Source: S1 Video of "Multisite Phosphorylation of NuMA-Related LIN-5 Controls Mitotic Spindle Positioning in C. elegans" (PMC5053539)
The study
The authors change single phosphorylated residues of LIN-5, a relative of mammalian NuMA that acts with GPR-1/2, Gα and dynein at the cell cortex, and test how this affects spindle positioning and chromosome segregation in C. elegans.

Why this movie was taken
It is the wild-type reference for the features scored in early embryos of the LIN-5 mutants. One untreated wild-type embryo, dissected from an adult and mounted on an agarose pad, is filmed by DIC (transmitted light, grey) with a 100x lens at 20°C. There is no fluorescent marker; contrast comes from the cell contents and boundaries. Single panel, anterior to the left. Frames are 5 s apart, played at 7 frames per second; no clock or scale bar is visible in the frames supplied. Printed labels name the cells: P0 (the one-cell embryo) in the first frame; ABa, ABp, EMS and P2 in the last.

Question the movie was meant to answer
What do the first two rounds of division look like in a normal embryo, in the position, movement and shape of the nuclei, spindles and cells?

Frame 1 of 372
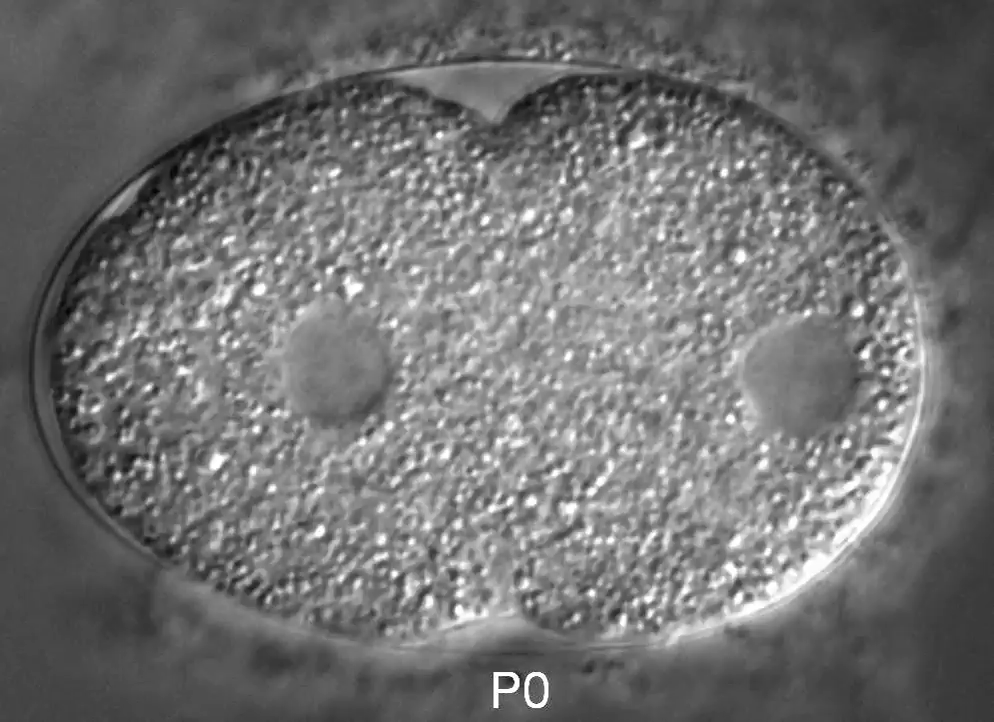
The wild-type zygote P0 is between DNA replication and mitosis in its first cell cycle, establishing polarity while its two pronuclei are still apart. Worm embryonic cycles alternate replication and mitosis without clear gap phases [PMC4521082], and DIC does not resolve chromosomes, so whether prophase has begun cannot be judged. Both pronuclei are smooth discs because they exclude the yolk granules and other organelles that roughen the cytoplasm. The oocyte pronucleus lies about a third of the way along the embryo from the anterior end, so it has probably begun migrating, and the sperm pronucleus sits close to the posterior cortex. Opposed indentations near mid-length, pulled away from the eggshell, are the pseudocleavage furrow. From other work, this furrow marks the edge of an actomyosin cortex contracting toward the anterior, as anterior PAR proteins segregate from posterior ones; it relaxes without dividing the cell.

Normally, microtubules from the sperm-derived centrosomes and dynein bring the pronuclei together, and the pair then centres and rotates onto the long axis. Cortical Gα, GPR-1/2 and LIN-5 recruit dynein, which pulls on astral microtubules, more strongly at the posterior. The spindle therefore shifts off-centre, giving a large AB and a smaller P1 whose next divisions differ in orientation and timing. None of these proteins is labelled here; positions and movements of nuclei, spindles and furrows will serve as the normal reference for LIN-5 phosphorylation mutants.

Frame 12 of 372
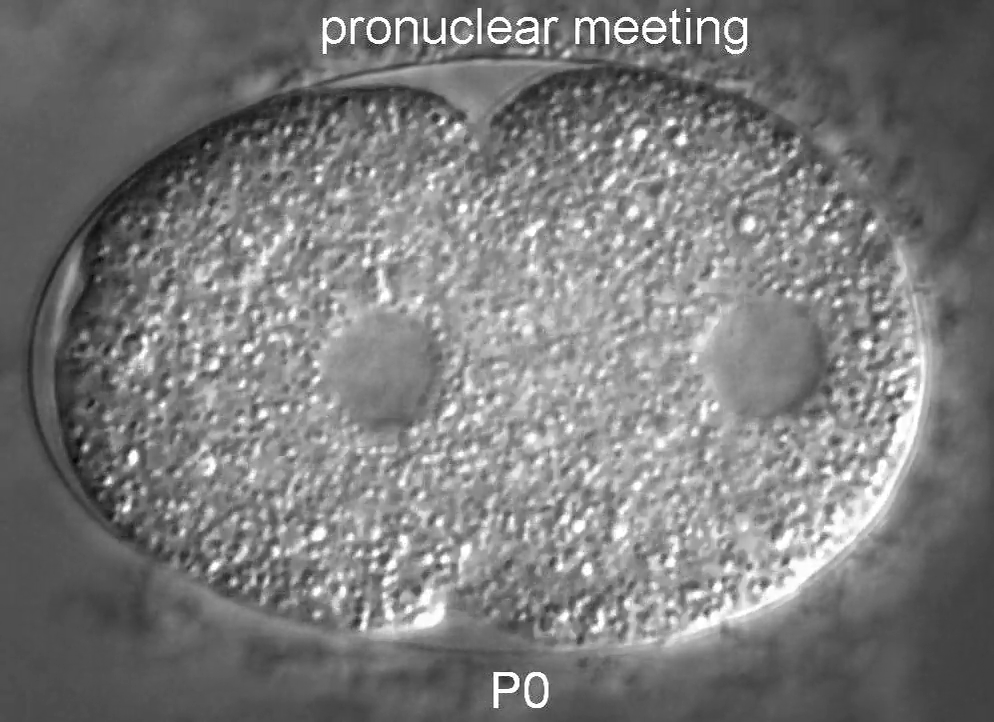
The two pronuclei are now approaching each other, but they have not yet met; the label names the stage under way. Over about 55 s the oocyte pronucleus advanced posteriorly, mostly in the first half, confirming that it is migrating, while the sperm pronucleus moved about three-quarters as far away from the posterior cortex. From other work, dynein on the oocyte pronucleus carries it along microtubules toward the sperm centrosomes, while forces on those asters draw the sperm pronucleus inward. The sperm pronucleus widened by roughly 5%, probably from continued nuclear import, whereas the oocyte pronucleus kept about the same size.

The pseudocleavage furrow persists and has moved anteriorly, more on one side than the other, and its tip on the other side reaches a little deeper. The anterior cortex has also drawn farther from the eggshell. Both changes fit continuing actomyosin contraction toward the anterior, the flow that helps segregate PAR proteins, so polarity is probably still being established as the pronuclei converge.

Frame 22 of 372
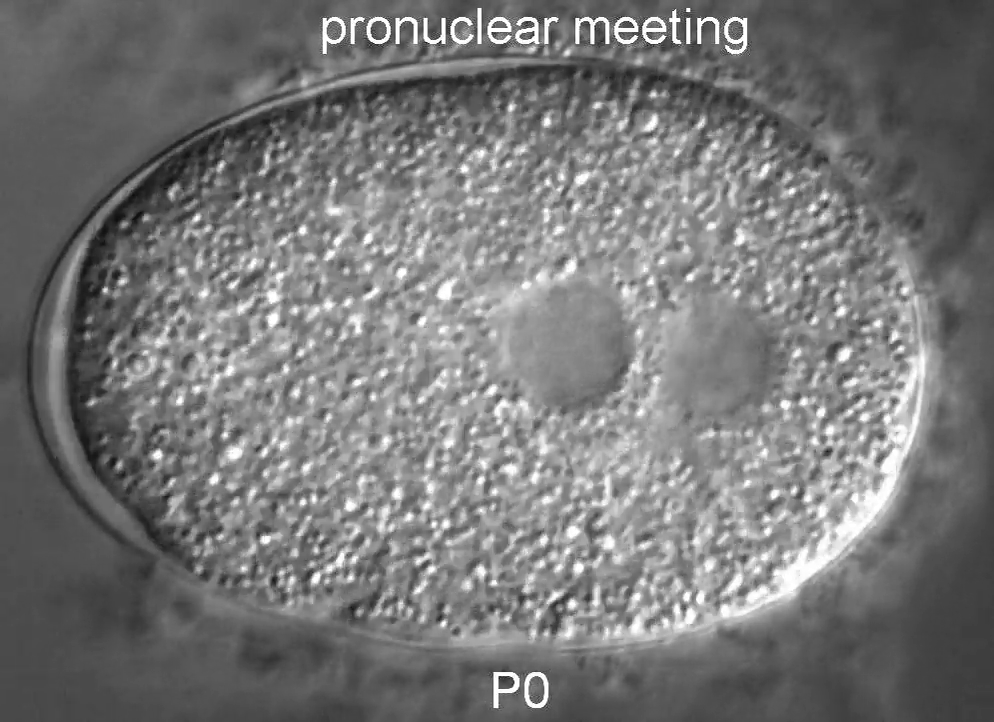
The oocyte pronucleus has entered the fast phase of its migration, while the pseudocleavage furrow has relaxed. It moved steadily toward the posterior for about 35 s, then roughly doubled its speed in the last 15 s. The sperm pronucleus advanced only about a quarter as far. In other work, such acceleration occurs when the oocyte pronucleus is captured by microtubules from the sperm centrosomes and dynein on its envelope walks toward them; capture is inferred here. Granule-poor patches now flank the sperm pronucleus on opposite sides, probably its two centrosomes, whose dense microtubules exclude yolk. A thin strip of granular cytoplasm still separates the pronuclei, so they have not met.

The shallower side of the furrow flattened first, then the deeper side drifted anteriorly and smoothed out. This fits declining cortical actomyosin contractility as the polarity-establishing flow ends. As the flanks refilled the eggshell, the anterior cortex withdrew farther, probably because the fixed cell volume was redistributed.

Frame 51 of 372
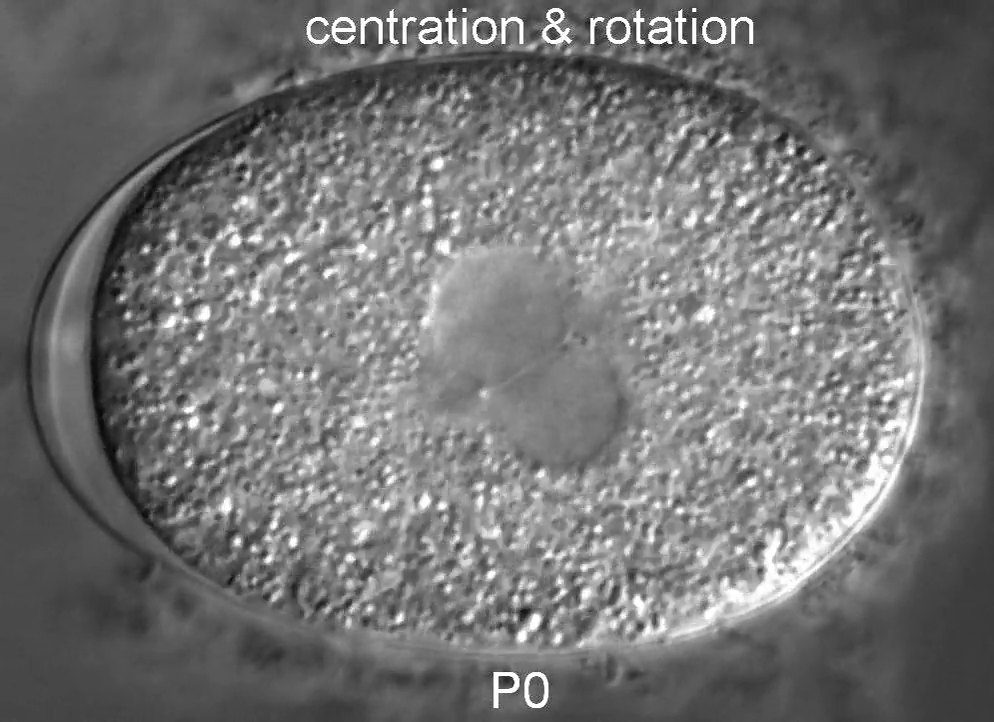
The zygote is now carrying its joined pronuclei to the cell centre while turning the centrosome pair toward the long axis. The pronuclei met within about 25 to 50 s, almost entirely because the oocyte pronucleus kept moving posteriorly. They then pressed together along a flat interface with both outlines intact, so the envelopes have probably not broken down. Granule-poor asters at opposite ends of that interface support the earlier centrosome identification.

The complex then travelled anteriorly and is almost central. Rotation was slight at first and became clear over the last 70 s: the leading aster swung anteriorly, its partner posteriorly, leaving their axis about 30° off the long axis. Unequal dynein pulling on the two asters, from cytoplasmic organelles and from cortical Gα/GPR/LIN-5 sites, probably drives both movements, as other work indicates. Completing this turn would set up an anterior–posterior spindle, so that division can separate the polarized cytoplasm.

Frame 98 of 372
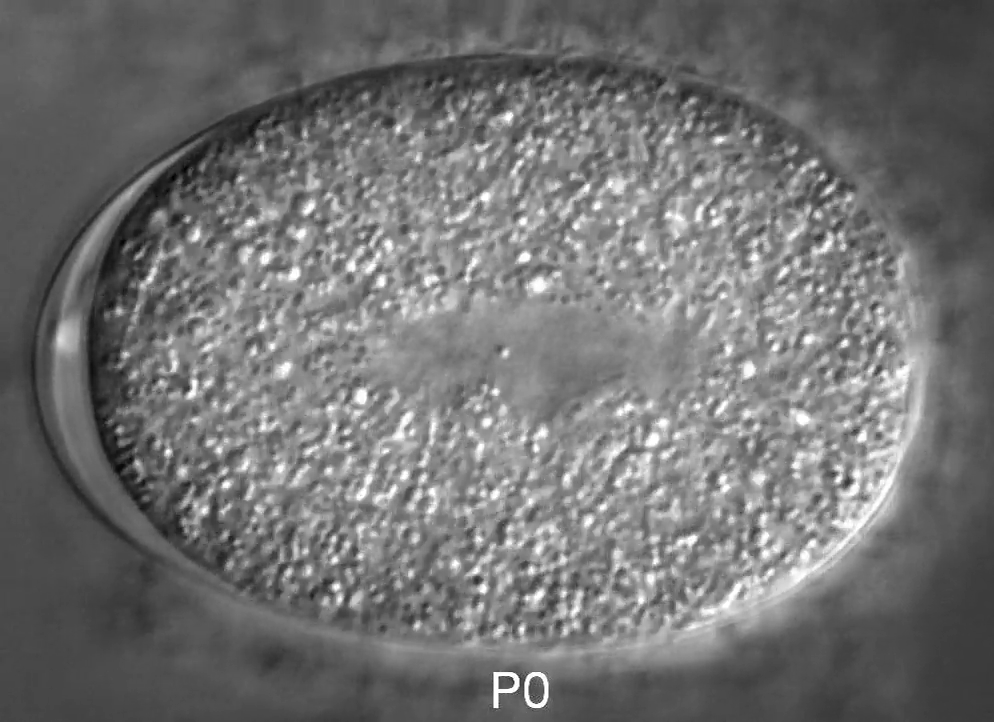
The zygote has completed rotation, entered mitosis and built its first spindle along the anterior–posterior axis. Within about 80 s the interface between the pronuclei lay nearly parallel to the long axis, with the asters anterior and posterior. The sperm pronucleus then lost its sharp outline before the oocyte pronucleus, though a tilt out of focus could contribute. Over the next 40–75 s both rounded outlines and their interface disappeared. This fits envelope breakdown, probably driven by CDK-1 and PLK-1, which lets microtubules reach the chromosomes.

The clear nuclear area flattened into a spindle-shaped zone joining two asters, where dense microtubules exclude yolk. It lengthened mainly toward the posterior in the last 80 s, leaving its middle slightly posterior of centre. Stronger posterior pulling by cortical Gα/GPR/LIN-5–dynein probably began this shift, as known from other work. Chromosomes are not resolved, so metaphase is likely but not proven; neither clear spindle rocking nor a cleavage furrow is visible.

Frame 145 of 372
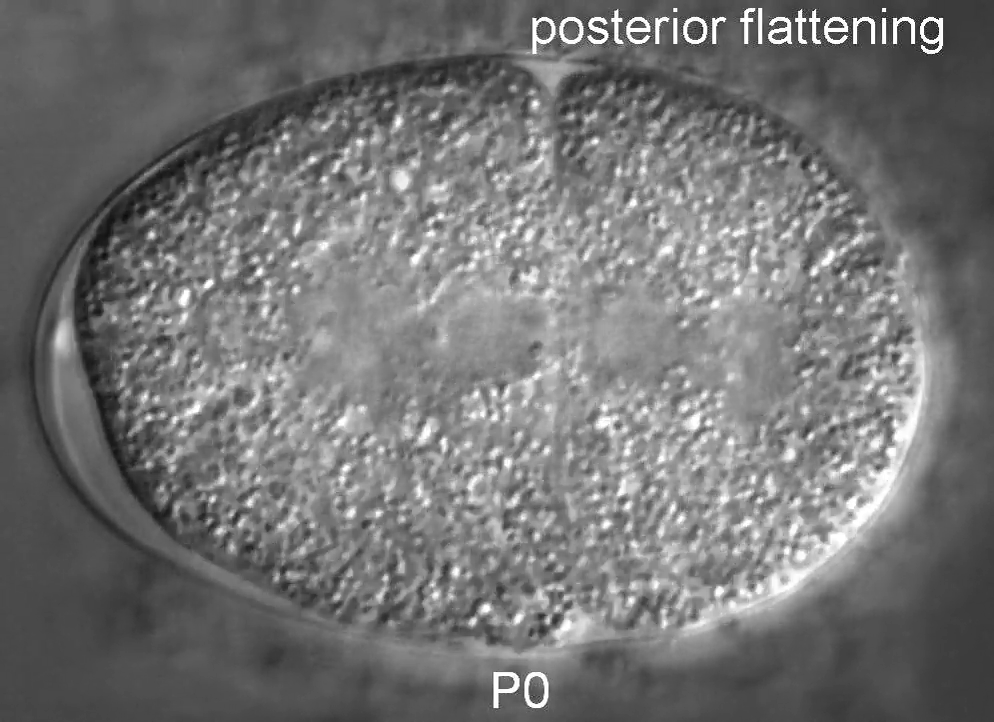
The zygote has carried its first mitosis through anaphase and is now splitting off-centre into AB and P1 as daughter nuclei re-form. Most elongation came in the first 40–80 s, mainly toward the posterior, supporting late metaphase in the previous note. As the spindle elongated it rocked: the posterior pole swung across the long axis and back for three to four cycles of roughly 25 s each over about 90 s, at most by about a tenth of the cell width, while the anterior pole swung less. The swings then died away as furrowing began. From other work, LIN-5–GPR–Gα-dependent dynein pulling on astral microtubules, enriched at the posterior, produces both the posterior shift and this rocking [PMC13277819].

Within about 100 s the cortex had indented on both sides, just posterior of mid-length. Known RhoA-driven actomyosin contraction, positioned by the spindle midzone and asters, probably powers this furrow. One side ingressed faster; a faint boundary now crosses most of the cell, but completion is not proven.

Rounded granule-free areas flank the boundary, probably nuclei rebuilding their envelopes. The posterior aster has broadened crosswise into a plate while the anterior stays rounder; stronger posterior cortical pulling probably stretches its centrosome.

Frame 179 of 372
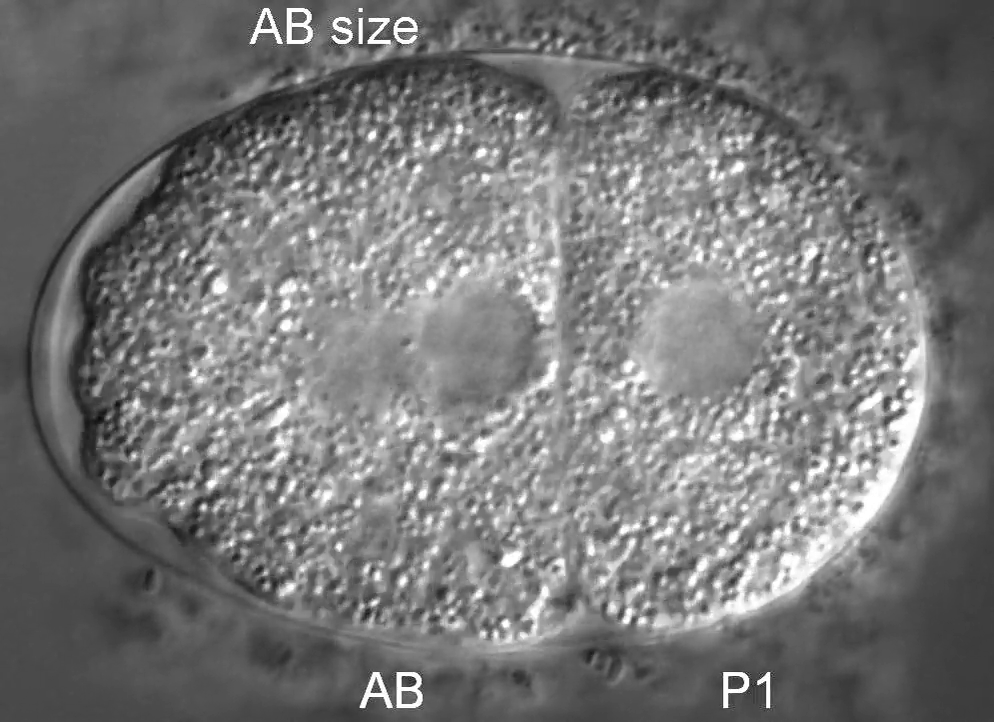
The embryo has become two unequal cells, AB and P1, and both have rebuilt interphase nuclei. A boundary spans the full width within about 55 s, so ingression looks complete, though DIC cannot show abscission. AB takes up roughly 57% of the length, the outcome of the off-centre spindle that LIN-5–dynein pulling is thought to produce.

Both nuclei rounded up, and they grew most clearly over the last 85 s, probably through nuclear import as chromatin decondenses and replication begins. The P1 nucleus moved posteriorly toward its cell's middle, while the AB nucleus stayed beside the boundary; P1's centrosomes probably draw its nucleus along.

The flattened posterior aster faded over roughly the first 90–115 s, whereas a granule-poor area persists anterior to the AB nucleus. In other work, depleting GPR-1/2 removes the expansion of outer centrosome material at mitotic exit and slows its loss by about a quarter at the posterior centrosome but not the anterior [PMC5829501], so stronger posterior pulling could explain part of the difference. AB's anterior cortex flattened and folded in two brief pulses within the last 40 s, with a smooth interval of about 15 s between them, suggesting renewed, pulsed actomyosin contractility.

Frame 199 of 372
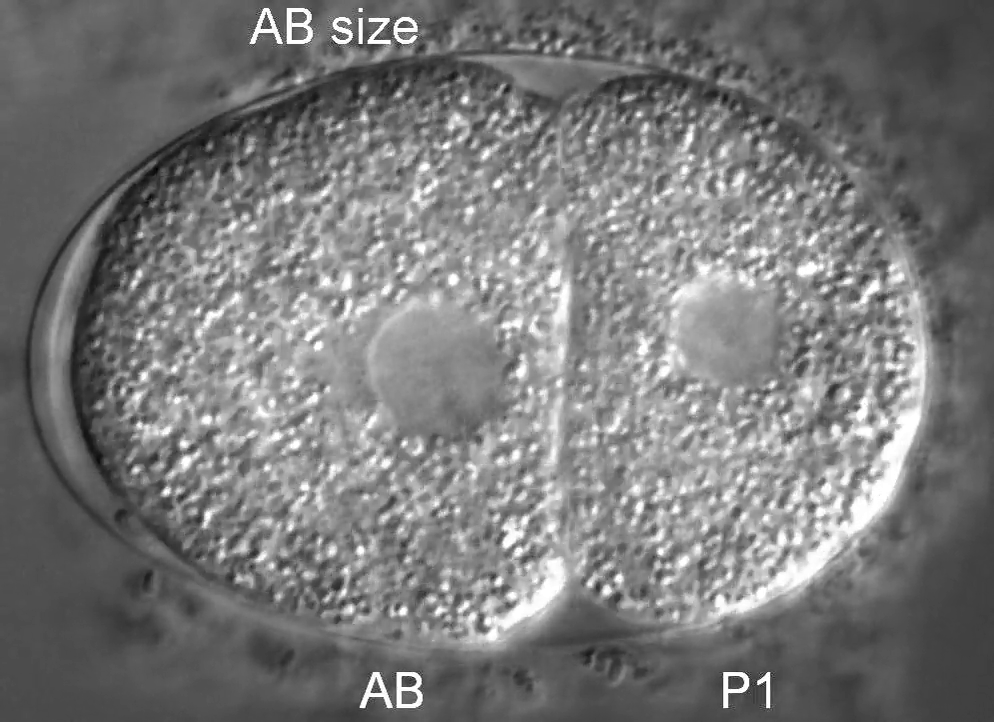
AB and P1 remain in interphase while AB recentres its nucleus before the next mitosis. Over about 100 s the AB nucleus moved steadily away from the cell boundary toward the cell's middle, drifting slightly sideways, into the granule-poor area anterior to it. That area shrank to a narrow crescent, which fits a leftover aster losing microtubules while its centrosomes, tethered to the nucleus, draw it along by dynein; the centrosomes are not resolved. The P1 nucleus moved less, continuing posteriorly.

The AB nucleus also grew modestly, probably through continued import during DNA replication. P1's looks slightly smaller, more likely because a different level is in focus than because it truly shrank.

AB's anterior ruffles largely smoothed, so that contractile episode was transient. Meanwhile the cells pulled farther apart at both edges of their contact, widening the gaps under the eggshell, probably because cortical tension is rounding them up. AB remains larger, and neither cell shows a spindle yet.

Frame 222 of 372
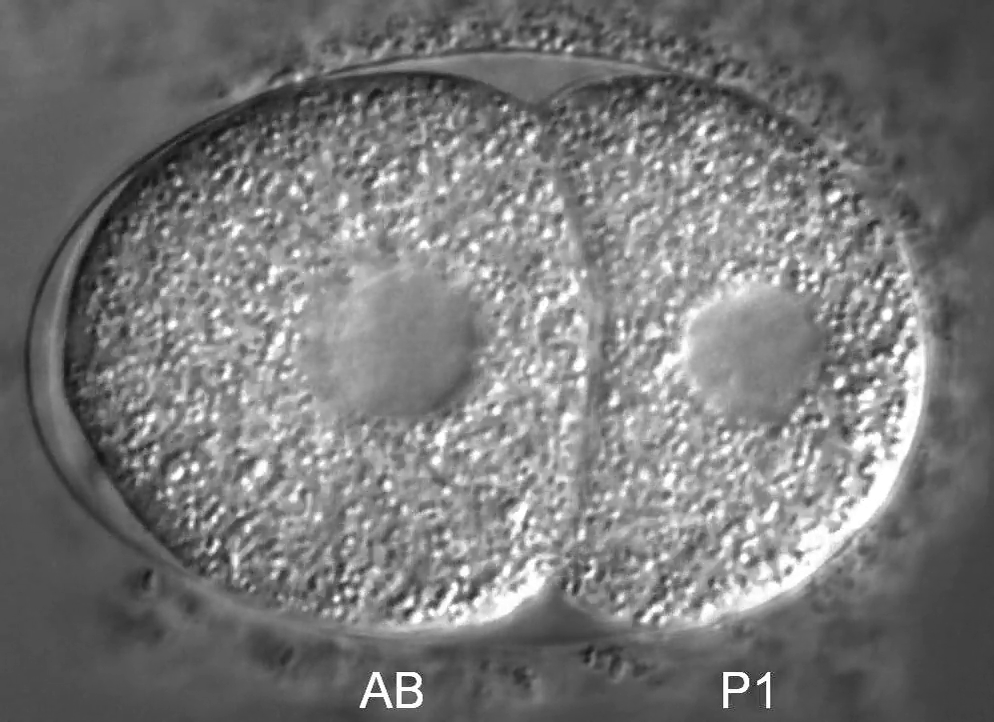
AB and P1 are still preparing for mitosis, with AB apparently closer to entry. Over about 115 s both nuclei enlarged, AB's more clearly in the second half and P1's from the start, probably through continued import; P1's growth supports a focus effect behind its earlier apparent shrinkage. Each nucleus also approached the middle of its cell, AB's anteriorly and P1's posteriorly.

A granule-poor zone has broadened along the anterior side of AB's nucleus and blurred its edge there. It may be a maturing centrosome gathering microtubules, though part of the nucleus out of focus would look similar. The rest of the outline persists, so envelope breakdown and a spindle are not evident.

During the second half, the cell contact bowed into P1 while its edges shifted anteriorly. AB probably has the higher internal pressure, from a cortex tightening before mitosis. In other work AB divides about two minutes before P1, because it receives more cell-cycle activators and P1 more checkpoint delay.

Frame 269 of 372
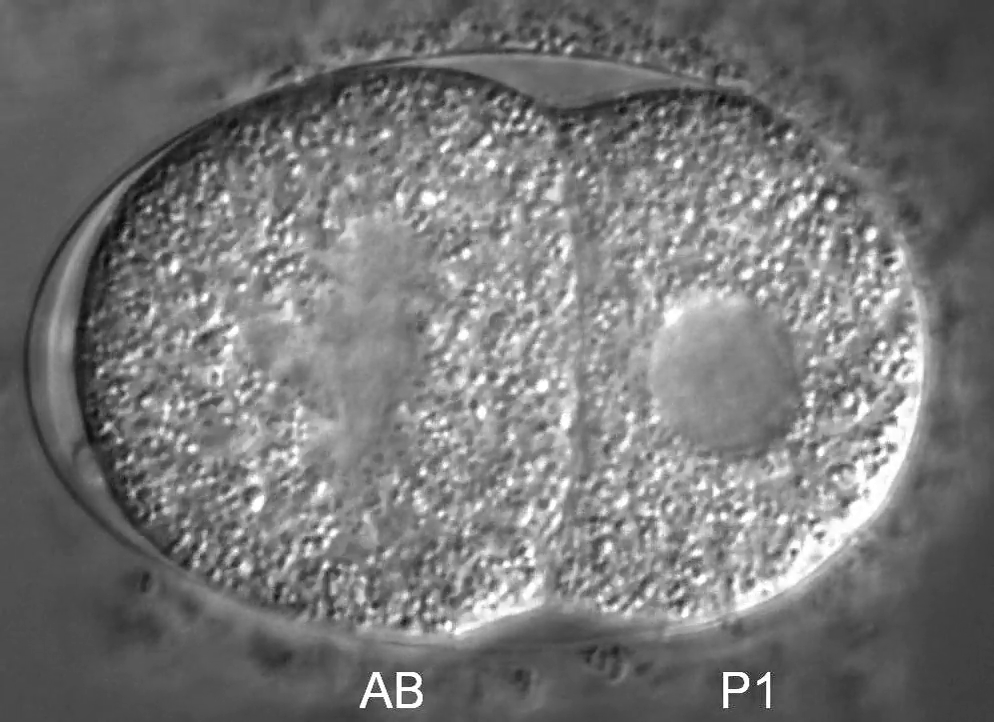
AB has entered mitosis with a spindle across the anterior–posterior axis, while P1 remains in prophase and has turned its centrosomes. The granule-poor zone anterior to AB's nucleus gave way to patches nearer its sides, and asters grew on opposite lateral sides over the first 80–115 s. This fits a centrosome pair separating around the nucleus. The nuclear outline broke up about 155–195 s into the interval, leaving a transverse clear zone joining the asters.

P1's nucleus swelled and shifted toward AB, mostly in the first 115 s, but its envelope is still intact, supporting the expected delay. Granule-poor patches first flanked it laterally, one of them toward the posterior. Over roughly 100 s the opposite patch then swung round to face AB, where it strengthened, while the other faded from focus. One end of the centrosome axis therefore visibly rotated, under the label naming this event, although its full angle cannot be measured. In other work, P1's spindle fails to rotate after GPR-1/2 depletion, and recruiting LIN-5 to the AB–P1 contact restores an axial spindle [PMC6214656].

The contact bowed farther into P1 until about 80–115 s, then nearly straightened as its edge notches became shallower. P1's cortical tension is probably catching up with AB's.

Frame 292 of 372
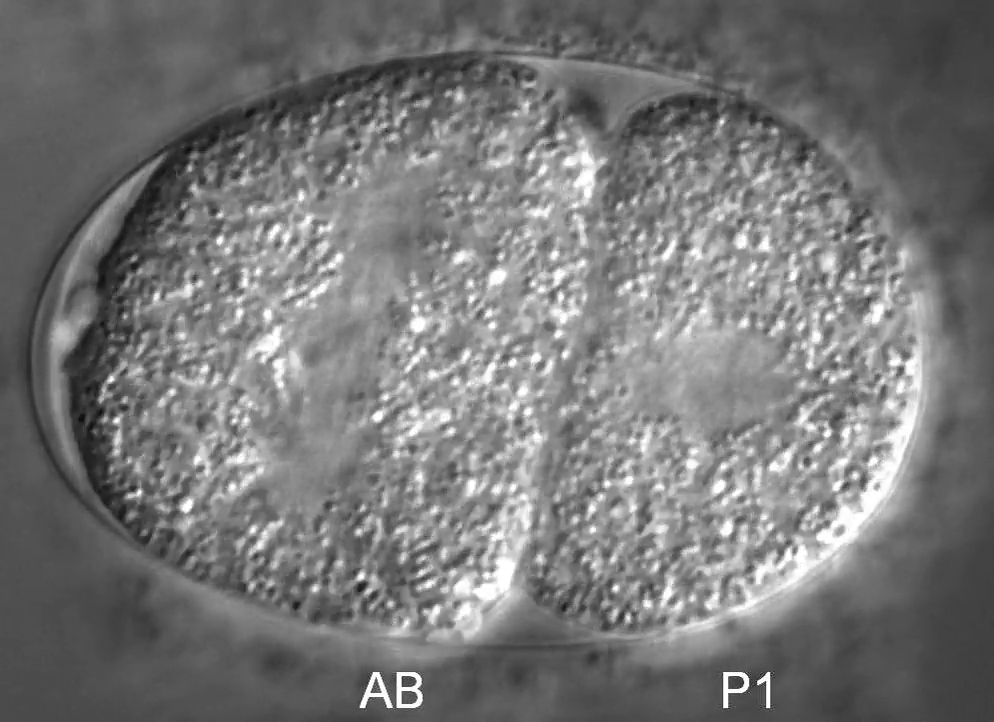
AB has probably entered anaphase and is skewing its spindle, while P1 has entered mitosis with a spindle along the anterior–posterior axis. AB's clear zone became fibrous and stretched laterally. In the last 20 s or so its tilt grew from about 10° to over 20°, one pole moving posteriorly and the other anteriorly, as the cell contact tilted the same way. In other work, chiral counter-rotating actomyosin flow in AB drives this skew, which places ABp posterior to ABa [PMC7394549]; the flow is not resolved here, and the eggshell probably constrains the turn.

After straightening, the contact bowed into P1 again from about 50 s. AB then pushed out a granular lobe beside the contact edge nearest its posteriorly moving pole, which merged back into its outline within about 30 s, and its anterior cortex ruffled. AB's contractility is therefore probably rising again, though no furrow is established.

In P1, a granule-poor aster spread between nucleus and contact within about 40 s, flattening that side of the nucleus. The nuclear outline was lost by about 75–95 s, and an axial, tapered clear zone remains. This supports centrosome rotation, probably by LIN-5–dynein pulling, and puts P1's envelope breakdown roughly two to three minutes behind AB's, as expected.

